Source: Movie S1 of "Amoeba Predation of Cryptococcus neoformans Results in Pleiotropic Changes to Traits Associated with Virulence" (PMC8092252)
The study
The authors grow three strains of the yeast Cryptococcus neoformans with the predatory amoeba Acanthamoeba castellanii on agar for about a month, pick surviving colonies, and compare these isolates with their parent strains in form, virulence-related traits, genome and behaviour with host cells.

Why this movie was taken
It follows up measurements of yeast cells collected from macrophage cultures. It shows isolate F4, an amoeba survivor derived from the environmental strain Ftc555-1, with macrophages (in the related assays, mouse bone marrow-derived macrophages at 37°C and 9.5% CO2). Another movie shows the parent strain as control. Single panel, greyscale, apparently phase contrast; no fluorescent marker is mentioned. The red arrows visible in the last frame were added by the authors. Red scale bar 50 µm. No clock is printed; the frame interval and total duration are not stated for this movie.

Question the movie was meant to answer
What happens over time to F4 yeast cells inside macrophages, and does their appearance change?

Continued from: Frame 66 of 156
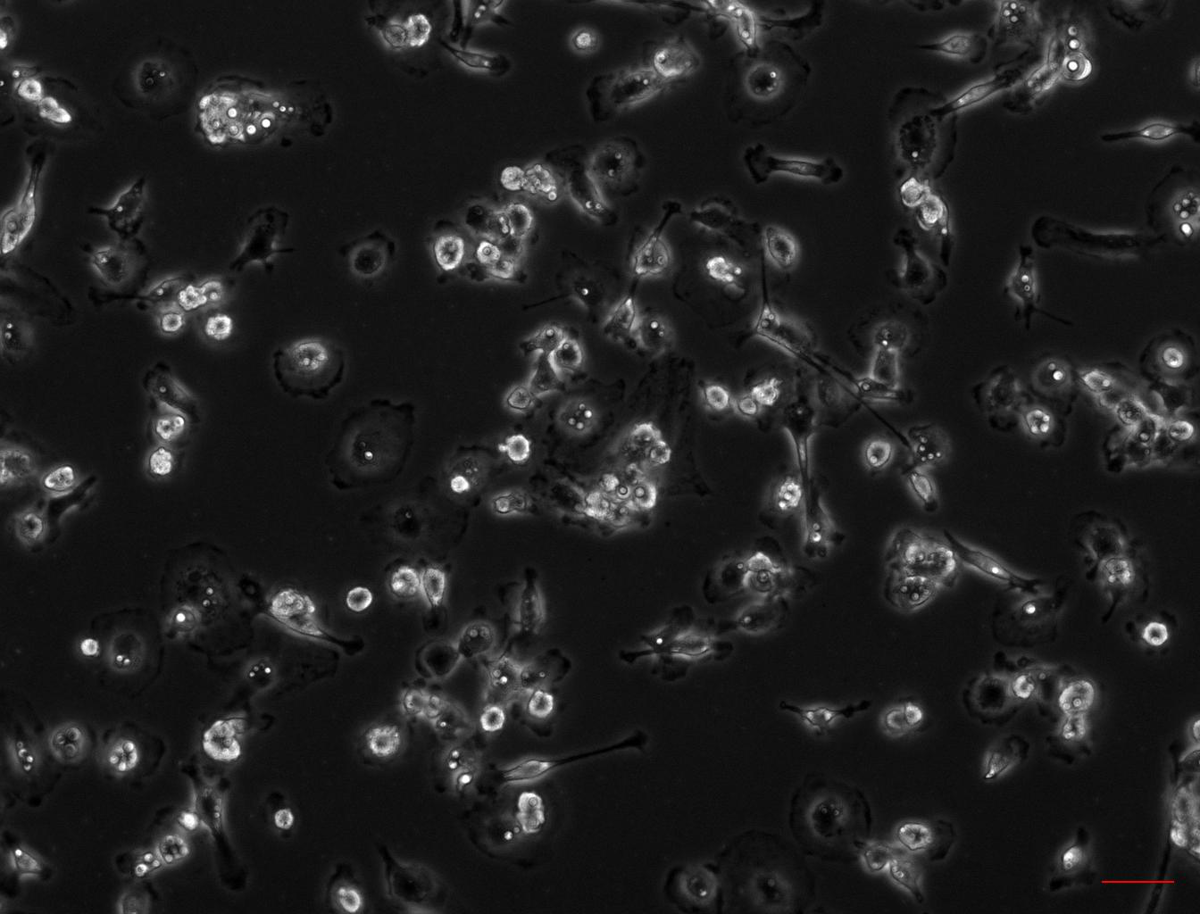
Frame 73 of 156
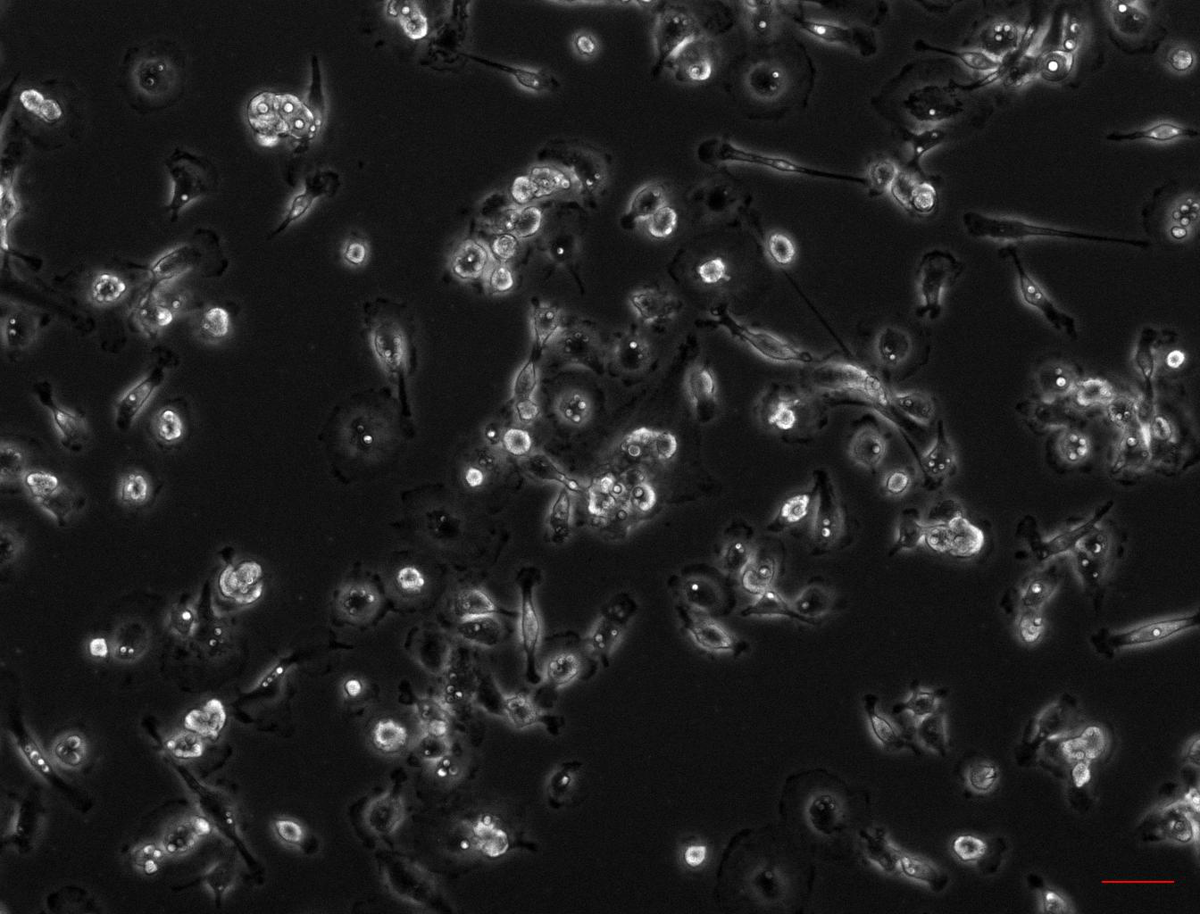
The macrophages carry on with their crawl-and-round cycle, and cell shape and neighbours now clearly limit how well yeast can be counted. The upper cluster draws in its lamella, heaps up and puts out a dark process, and fewer, packed round profiles are visible; the three small bodies still sit at its edge with their own host. Its brightest bodies are about 5–6 µm across, somewhat larger than the trio beside them, which could mean an older or larger yeast or just a brighter outline.

To the lower left, a spread host narrows into a spindle and its bright bodies fall into line along it, again as internal cargo would. Nearby, a spindle-shaped macrophage separates from a host packed with round bodies and contracts into a small bright ball, while the packed host stays rounded. A neighbouring isolated cell spreads, rounds and spreads again, so such rounding need not mean death.

In the far host the body with the ring-like surround keeps a bright core near 6 µm. The near-stationary host keeps its bodies at similar size, and I see no definite budding, lysis or expulsion.

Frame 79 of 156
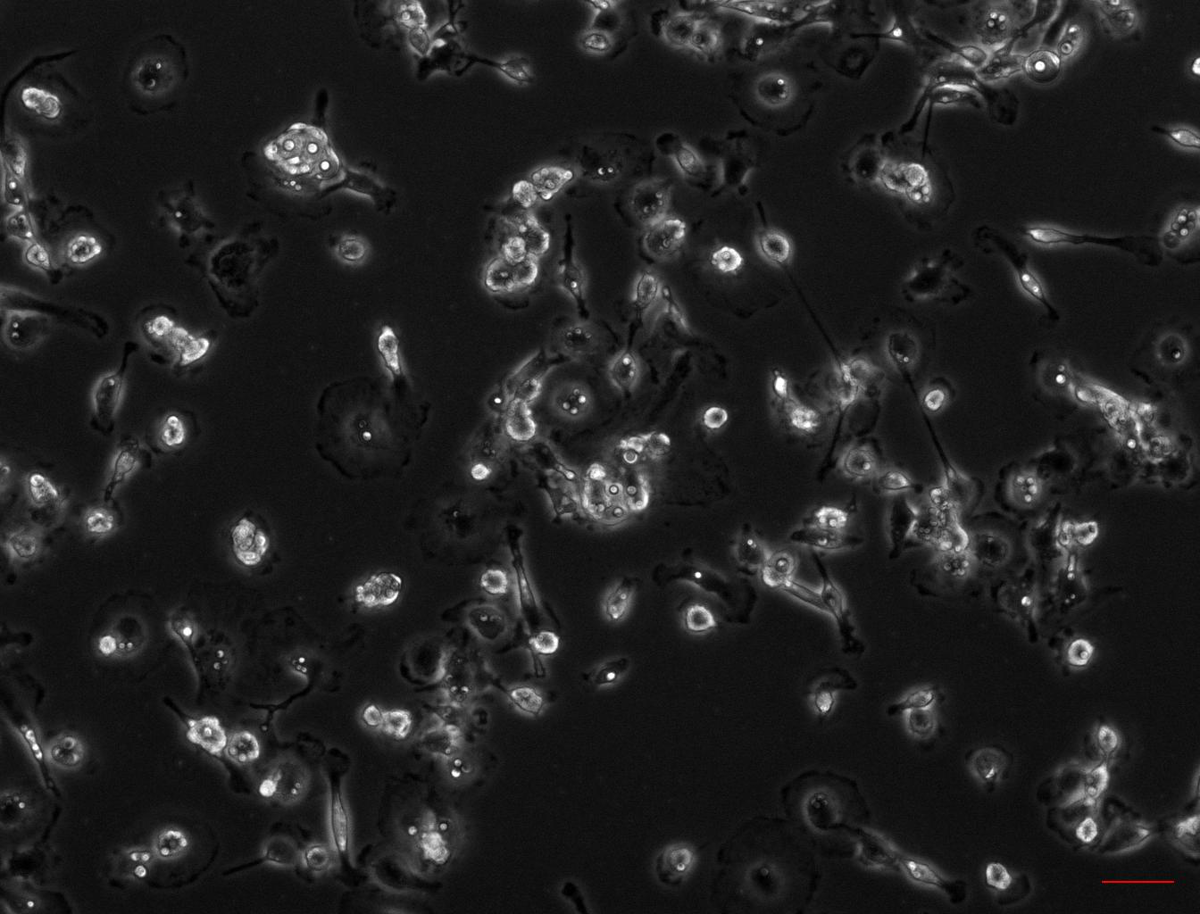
The macrophages can reverse their polarity, withdrawing one end and spreading from the other. Above the broad, disc-like host left of the central group, a macrophage loses its wide front lamella and contracts into a narrow, bright body, while its former tail widens where it meets that host. Local actin assembly at the contact, with myosin contraction behind, probably drives this. The disc-like host stays flat and keeps its two bodies.

Below it, two loaded hosts become one crowded unit. A spread host snaps into a bright ball within one frame, opens again with a round body bulging at its edge, and one or two frames later is pressed against its rounded neighbour. They then hold together as a single body with many round profiles. Adhesion, fusion or passage of yeast between them would all look like this.

The upper cluster spreads again and re-exposes its bright bodies, still 5–6 µm across. The far host's ringed body has a core of about 6 µm, only slightly above its earlier 5–6, so growth is suggested at most. The near-stationary host's bodies look unchanged.

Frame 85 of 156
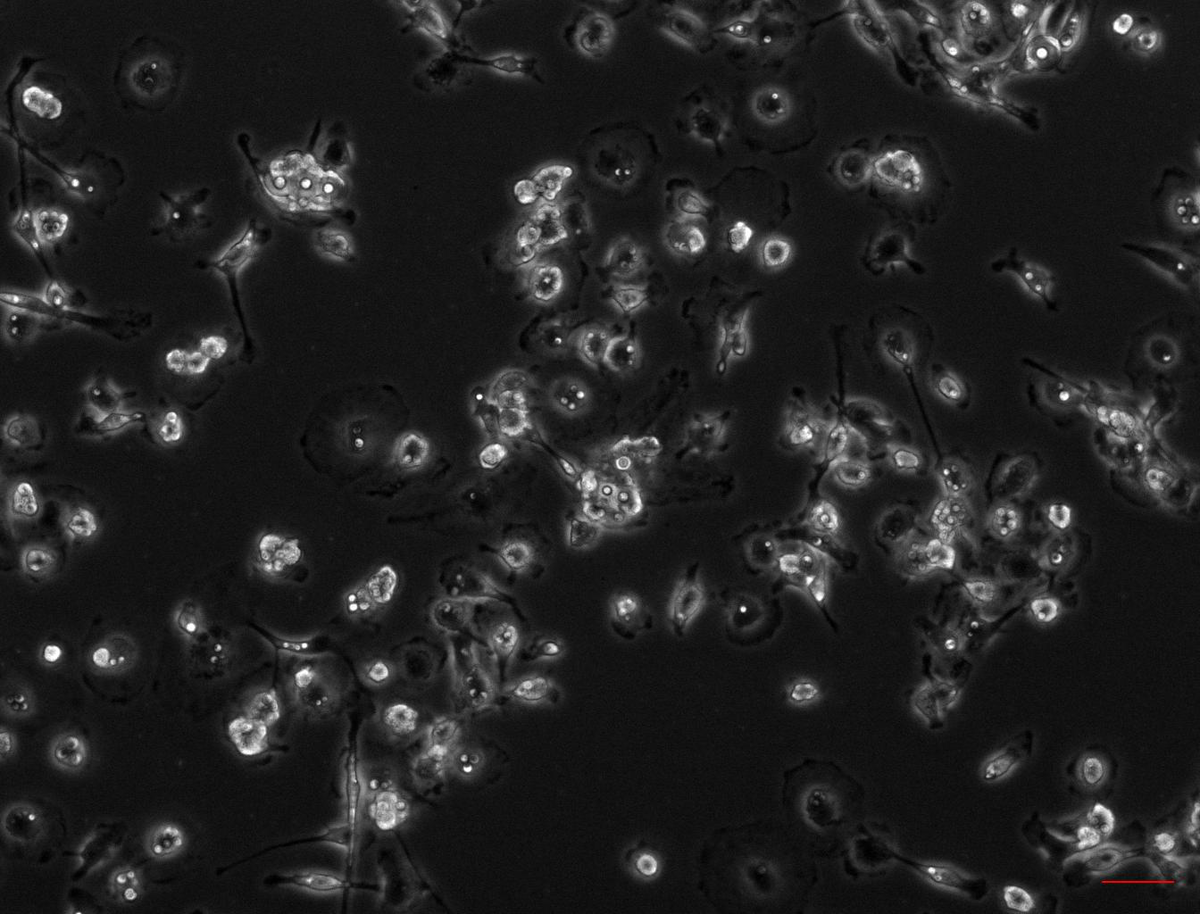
The macrophages are still strong enough to haul their cargo through large shape changes. The host that widened its former tail against the broad, disc-like cell follows through: its bright body rounds up, moves along that neighbour and settles at its side as a compact cell, so the polarity reversal led to real travel. Lower down, a thinly spread host withdraws its lamella into a narrow, arched bridge and its bright bodies fall into line, again as internal cargo would.

The small cell near the upper cluster that had dimmed stays intact and ends beside the cluster, which makes membrane failure less likely.

Several ring-like bodies persist in the central cluster. The clearest has a bright core of only about 4 µm, the usual yeast size, inside a dark surround; the extra width is therefore in the surround, as a capsule or phagosome space would give. In the far host the ringed body's core reaches 6–7 µm, up from about 5 some 30 frames ago, so its cell body is probably enlarging. The near-stationary host's bodies look unchanged, and I see no definite budding, lysis or expulsion.

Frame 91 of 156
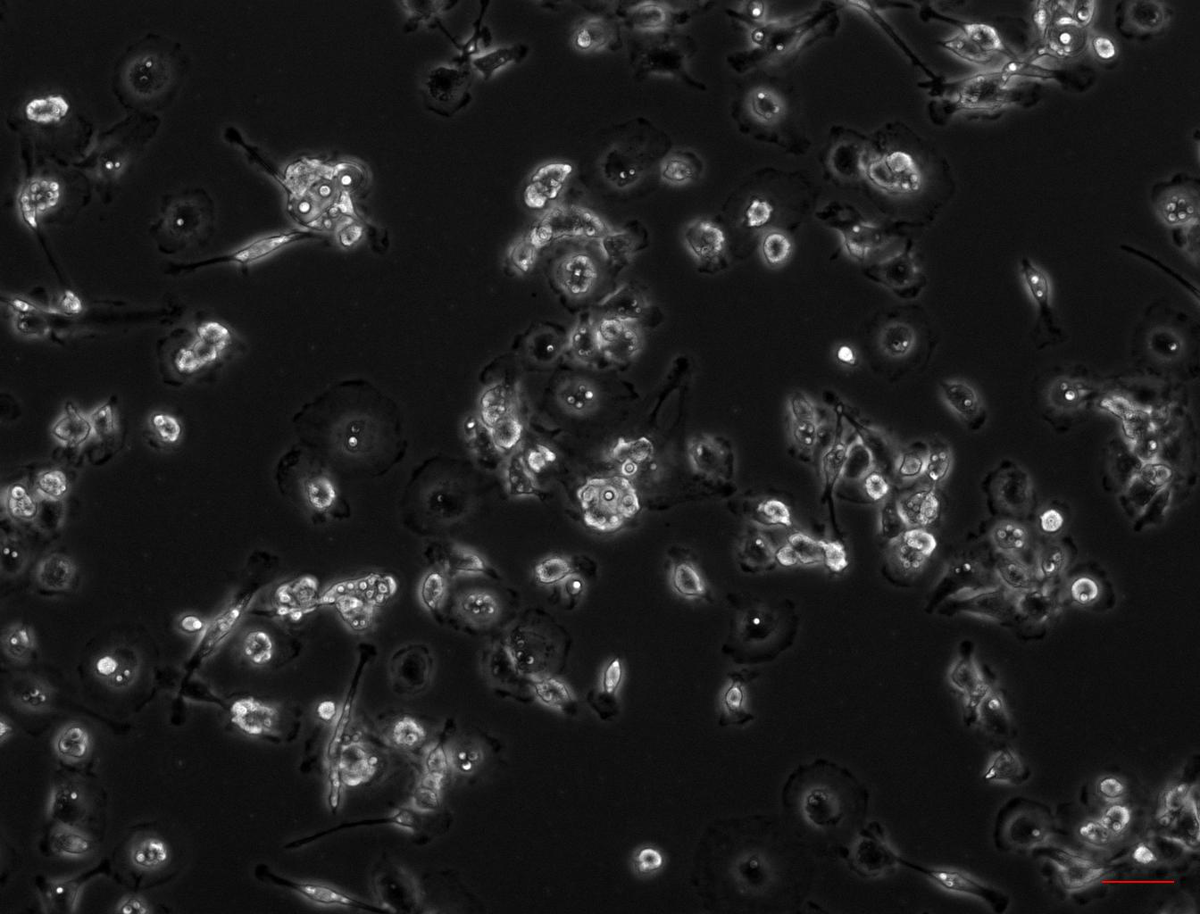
The macrophages are meeting and sharing contacts, and one encounter makes their cargo unusually easy to see. The host that had narrowed into an arched bridge reaches the crowded two-host unit beside it; their bodies form one continuous line, then the crowded unit's end spreads to expose a packet of discrete, small round bodies, and a neighbouring lobed host joins. Alignment along a stretched cell is most likely. Fusion or transfer between hosts is possible, but no boundary can be followed here. The higher count follows spreading and the earlier joining of two loaded hosts, so it does not prove replication.

To the right of the central group, a host loses its long tail and settles as a flat disc, completing rear release. Another stretched thread disappears, leaving a small bright ball about 12 µm across: perhaps a rounded host, a pinched-off fragment or, less likely, a freed yeast.

The clearest ring-like body in the central cluster keeps a core near 4.5 µm as the cluster compacts, with no clear growth over these few frames. The far host's core is just under 7 µm. The near-stationary host's cargo looks unchanged.

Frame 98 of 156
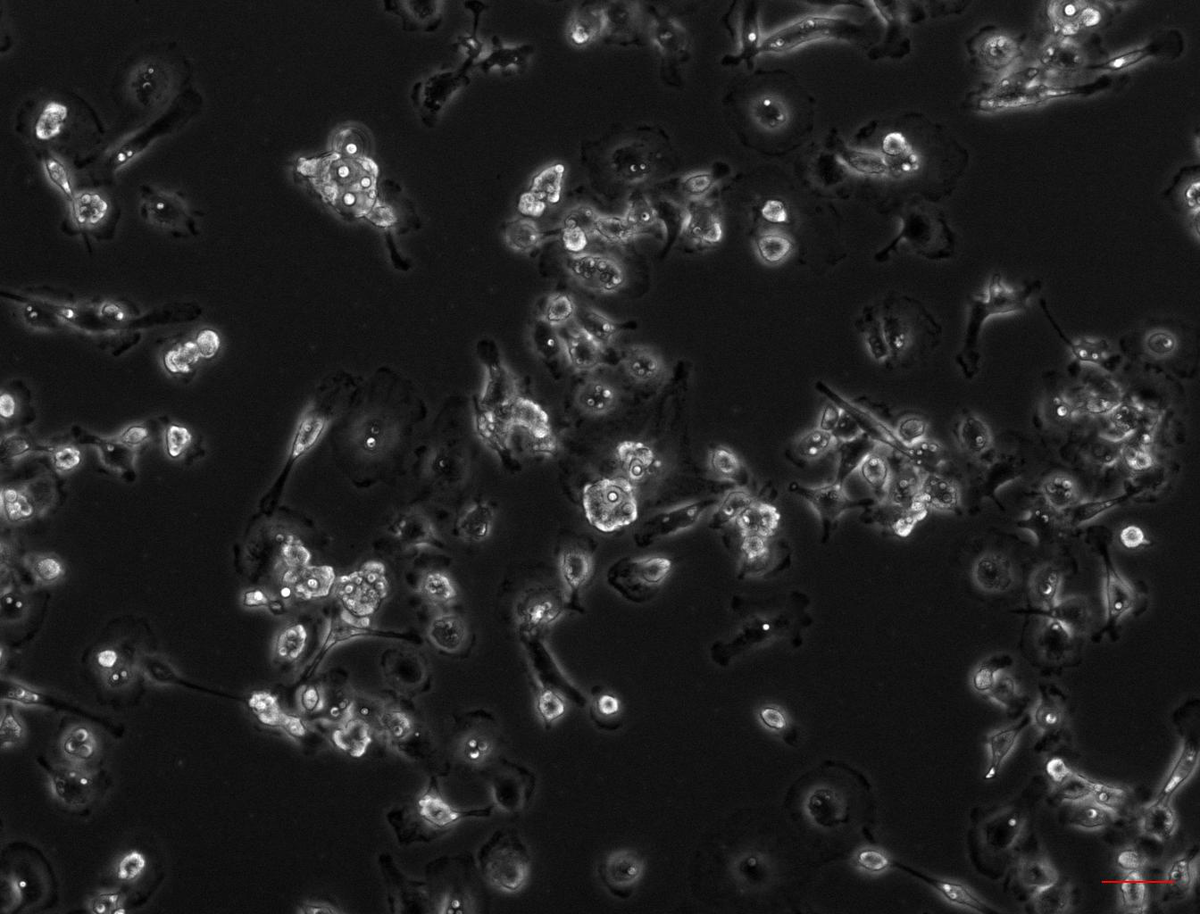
The macrophages keep making and breaking contacts, and this lets me narrow an earlier possibility. The host packed with round bodies and its lobed neighbour develop a visible gap before pressing together again, so they were probably separate touching cells rather than fused. The neighbour to their left draws in its long body and a broad lamella spreads beside them, while the packed host contracts and its many bodies crowd together.

Beside the broad disc-like macrophage, the compact host puts out a tail and becomes a spindle over several frames; the disc-like cell keeps its two bodies at similar size. At the upper cluster, a long process and its spindle-shaped body disappear much faster, probably through release of the distal adhesion and myosin-driven recoil.

The upper cluster's bright bodies now measure about 6–7 µm, against 5–6 µm some 20 frames earlier. One at its edge sits centrally in a smooth, thin-rimmed sphere roughly 30 µm across, much like the ringed body in the far host. A refractile core makes a plain vacuole or rounded host less likely, so I favour an encapsulated yeast, though a wide phagosome would look similar. Budding and lysis remain unproven.

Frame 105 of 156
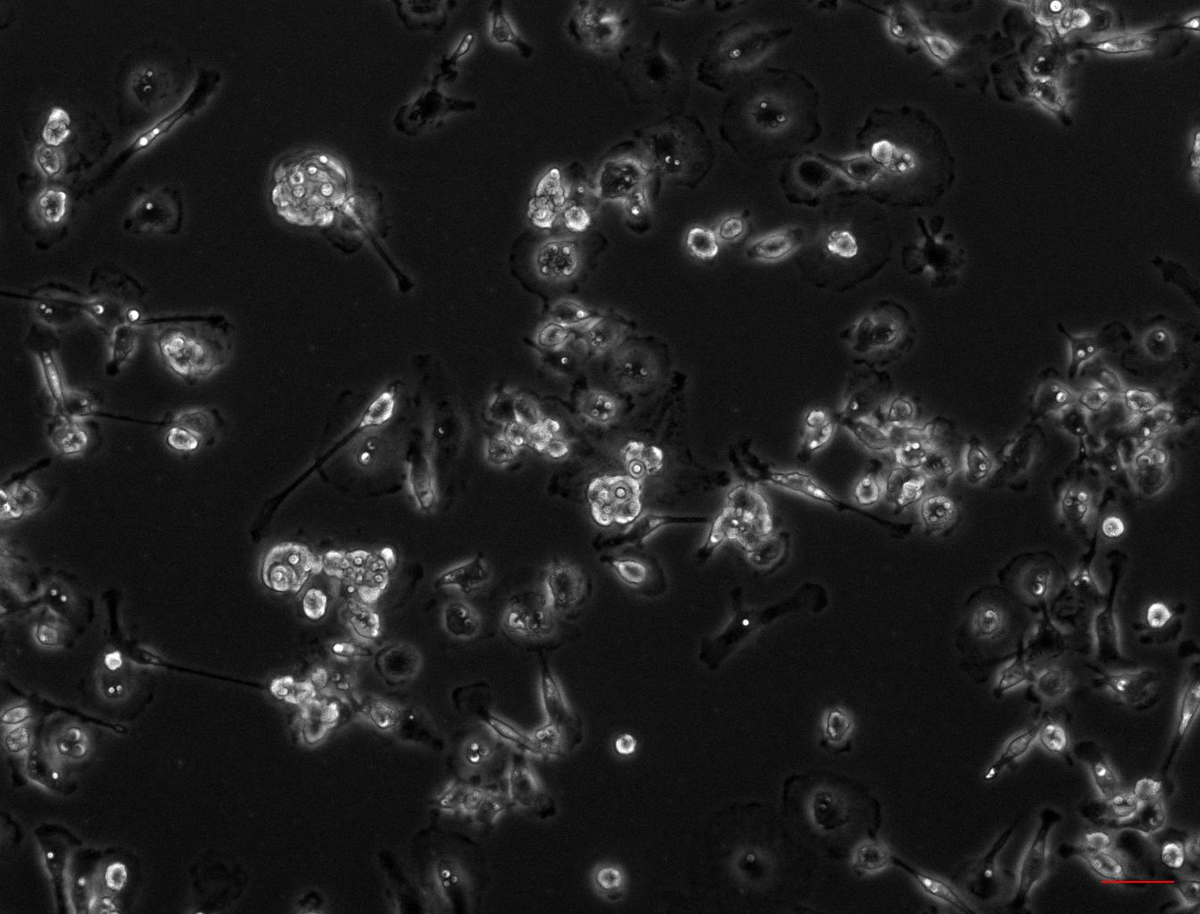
The most heavily loaded macrophages are now compacting, and this hides rather than changes their contents. The upper cluster draws in its irregular edges over several frames and becomes one smooth, round mass packed with round profiles, anchored by a single long process. The thin-rimmed sphere at its edge is drawn into that outline, and its bright core moves in with it, so losing sight of the rim does not show that the sphere has gone.

The host beside the packed macrophage likewise withdraws its lamella and rounds up, revealing a broad ring about 15–20 µm across around a bright core of 5–6 µm. The core makes a yeast with a thick capsule, or a yeast in a swollen phagosome, likelier than an empty vacuole.

In the central cluster, the clearest ring-like body has a core of about 5 µm, up from about 4 some 20 frames ago, so the cell body itself seems to be growing slowly.

Elsewhere, a compact cell below the central cluster elongates, then contracts into a small bright ball, so such balls can be rounded hosts. The spindle beside the disc-like macrophage stretches its tail beyond 100 µm, while the disc-like cell keeps its two bodies. I see no definite budding, lysis or expulsion.

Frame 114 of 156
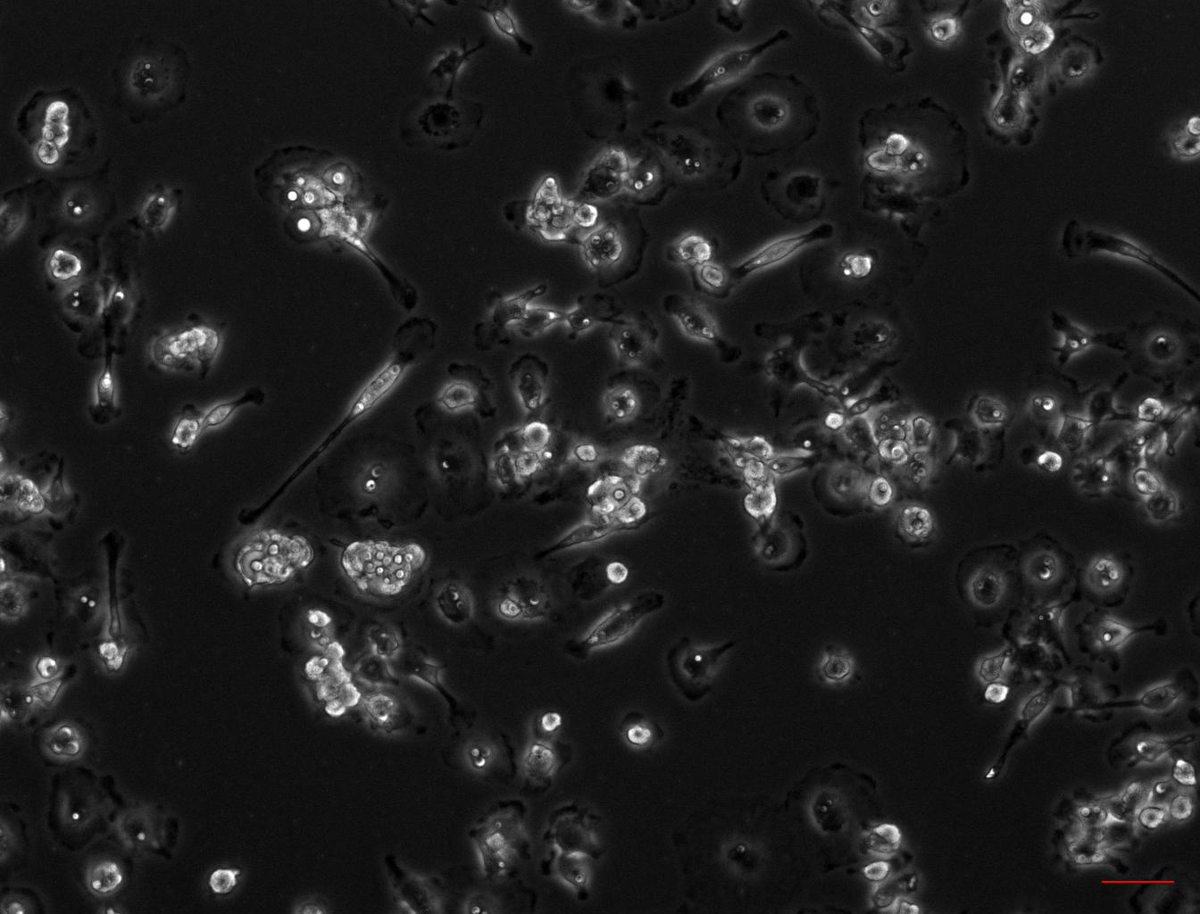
The most heavily loaded macrophages now sort into separate compact bodies. The touching pair packed with round bodies draws apart within a few frames, leaving a clear gap, which supports my reading of adjacent cells rather than stable fusion. The left mass gathers in its bright lobes and becomes a smooth oval, and its broad ring stays as a crescent around a core of about 6 µm, as a yeast in a thick capsule or wide phagosome would. The right mass keeps many similar-sized bodies of 4–5 µm.

The upper cluster reopens from its round state and exposes several very bright bodies. The largest has a core of 8–9 µm in a dark surround, and two others reach about 7 µm, well beyond any refractile yeast-like body at the start. Spreading explains why they come into view but not their size, so these are probably enlarged yeast. The central ring's core, now 5–6 µm, has also kept widening.

The tether to the lower group vanishes between successive frames, as tension-driven recoil would do. The long-tailed spindle beside the disc-like host stretches forward. The disc-like host's two bodies look unchanged, and I see no definite budding, lysis or expulsion.

